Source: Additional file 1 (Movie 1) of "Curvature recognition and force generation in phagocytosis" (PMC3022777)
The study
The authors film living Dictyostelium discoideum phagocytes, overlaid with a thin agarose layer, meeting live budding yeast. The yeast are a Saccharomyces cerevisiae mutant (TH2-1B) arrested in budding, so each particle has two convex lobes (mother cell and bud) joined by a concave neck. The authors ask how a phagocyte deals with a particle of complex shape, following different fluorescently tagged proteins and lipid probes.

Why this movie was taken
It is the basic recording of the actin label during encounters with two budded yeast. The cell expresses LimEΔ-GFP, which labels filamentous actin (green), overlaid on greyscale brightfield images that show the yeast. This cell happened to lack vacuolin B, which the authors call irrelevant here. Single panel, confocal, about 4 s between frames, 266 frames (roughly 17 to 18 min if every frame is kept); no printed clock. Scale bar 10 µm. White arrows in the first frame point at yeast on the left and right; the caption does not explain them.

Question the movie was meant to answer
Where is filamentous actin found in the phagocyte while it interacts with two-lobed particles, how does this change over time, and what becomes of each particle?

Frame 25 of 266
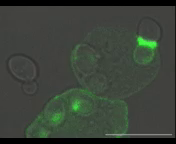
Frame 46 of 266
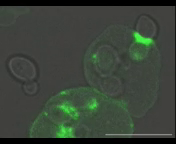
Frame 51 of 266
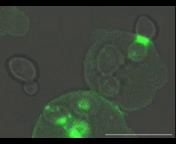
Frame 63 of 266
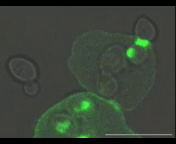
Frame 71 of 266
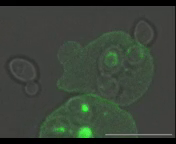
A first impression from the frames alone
One cell gives opposite outcomes at the same yeast neck: release after the first collar, retention and probable cutting after the third. Seen: the near lobe is enclosed and a neck collar is held from about frame 16 to 63. The lobe is released still joined to its partner by 84-86, re-enclosed by 205, and collared again by 213. After that collar is lost (235) the lobe stays deep inside while its partner remains outside (250-266). Cell, particle and neck are the same, so fixed particle geometry cannot by itself set the fate. Inference: the first squeeze may have weakened the neck, the cell state may have changed, or the outcome may be stochastic at a bistable rim. The larger second collar on the other yeast also ended in release, so collar size and duration do not predict fate here.

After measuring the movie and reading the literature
Same yeast neck: first released, later severed
In one film, one amoeba gripped the waist of a budded yeast with an actin ring, let it go, gripped it again minutes later and this time kept one half, a sequence the original authors already describe.

What cannot be tested comes first: one neck was gripped twice, by one cell, in one film. No outcome frequency, wall damage or force can be measured, and 0 of 5 other opened movies contain a repeat.

An amoeba trying to eat a two-lobed yeast swallows the near lobe and builds a dense actin ring round the waist. The reader noted that this cell did so twice to one yeast with opposite results, and the pixels confirm it. The first ring lasted frames 13-66; the lobe came back out by 81-84 and the lobes stayed together for a hundred frames. The cell meanwhile gripped and released a second yeast (139-190). It then ringed the first waist again (210-234), and this time the near lobe stayed inside and moved on its own while its partner remained outside.

Ring size and duration do not order these three outcomes: the successful ring was the shortest, and peak areas lie within about 13%. One thing differed. Lobe spacing rose during the successful grip in 4 of 4 tracking settings (about 4.2 to 4.6-4.8 um) and stayed flat or fell during the failed grip on that neck in 4 of 4. I infer that the neck was yielding before the actin vanished. This is not a rule. The released left yeast gave -0.02 or +0.17 um, and the severing cell of Movie 2 gave +0.41 or +0.02 um, depending on window size; its ring thickness showed no clear trend.

Why the second grip worked is undecided. Weakening by the first is possible, but Movies 2 and 11 show severing with no earlier released grip on film. The particle had also turned, so the neck was the same but the pulling direction was not. Chance remains as good an account. That fixed neck shape alone did not set fate is fair for this one neck, if the neck was undamaged.

The event is not new. The first Results section and Figure 1 state that two encounters end in release and that a second attempt on the first particle severs it; Figure 1b traces the halves from 883 s. The authors also propose fluctuation between unstable states, and elapsed time or tension as release triggers. The nearest other paper opened, a stochastic zipper model, yields complete or stalled uptake from small parameter changes. What is left as new is a duration and spacing comparison from a single neck, and an untested priming idea. The linked commentary could not be opened. The finding is real but already reported, and scores low.

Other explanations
1. Grip 1 weakened the neck (about 20%, may combine with others). For: same neck, shorter second grip, spacing rose only then. Against: Movies 2 and 11 show severing with no earlier released grip on film (2 of 2; an off-film one cannot be excluded); spacing was not lengthened during grip 1. Spacing did drift from about 3.9 to 4.25 um while the yeast was free (frames 112-184), which may be tilt. Causal test not possible here.
2. Cell state or pulling direction changed (about 30%). For: lobe axis had turned from near vertical to near horizontal. Against: tension not measured.
3. Chance at an unstable rim (about 35%). For: Movie 3 switches after 4 minutes. Not testable with 3 grips.
4. Lobes still bridged out of plane (about 7%). Against: independent movement of the halves.
5. Yeast separated by itself (about 8%). Against: timing coincides with the grip.

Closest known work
Nearest, opened: PMC3022777 (the source), which reports the same sequence and severing; only the grip durations and the spacing comparison between attempts are left as new, from one neck. Opened at passages: PMC2991294, a stochastic zipper model in which slight parameter variations give complete or stalled uptake; no severing and no repeated grips. Not available to open: PMC3187904, linked commentary "Actin switches in phagocytosis". Abstracts only: PMC12869388 / PMC12873970 (models of biting versus engulfing soft targets) and PMC12716991 (target tension and biting).

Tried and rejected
Circle/ellipse fits drifted onto the collar and were discarded. The first template tracking partly followed the collar edge in grip 1, so it was repeated with four window sizes and with the left yeast and Movie 2 as comparisons. Lengthening as a general mark of success: not supported, since Movie 2 depends on the window and the left yeast is equivocal. Collar area and duration as predictors: they do not order the 3 grips (peak areas within about 13%, shortest grip succeeded), which is too few to rule them out generally. Movie 2 and 3 automatic scale bars failed; the Movie 2 scale was read from the displayed bar. Literature searches found no repeated-grip test.

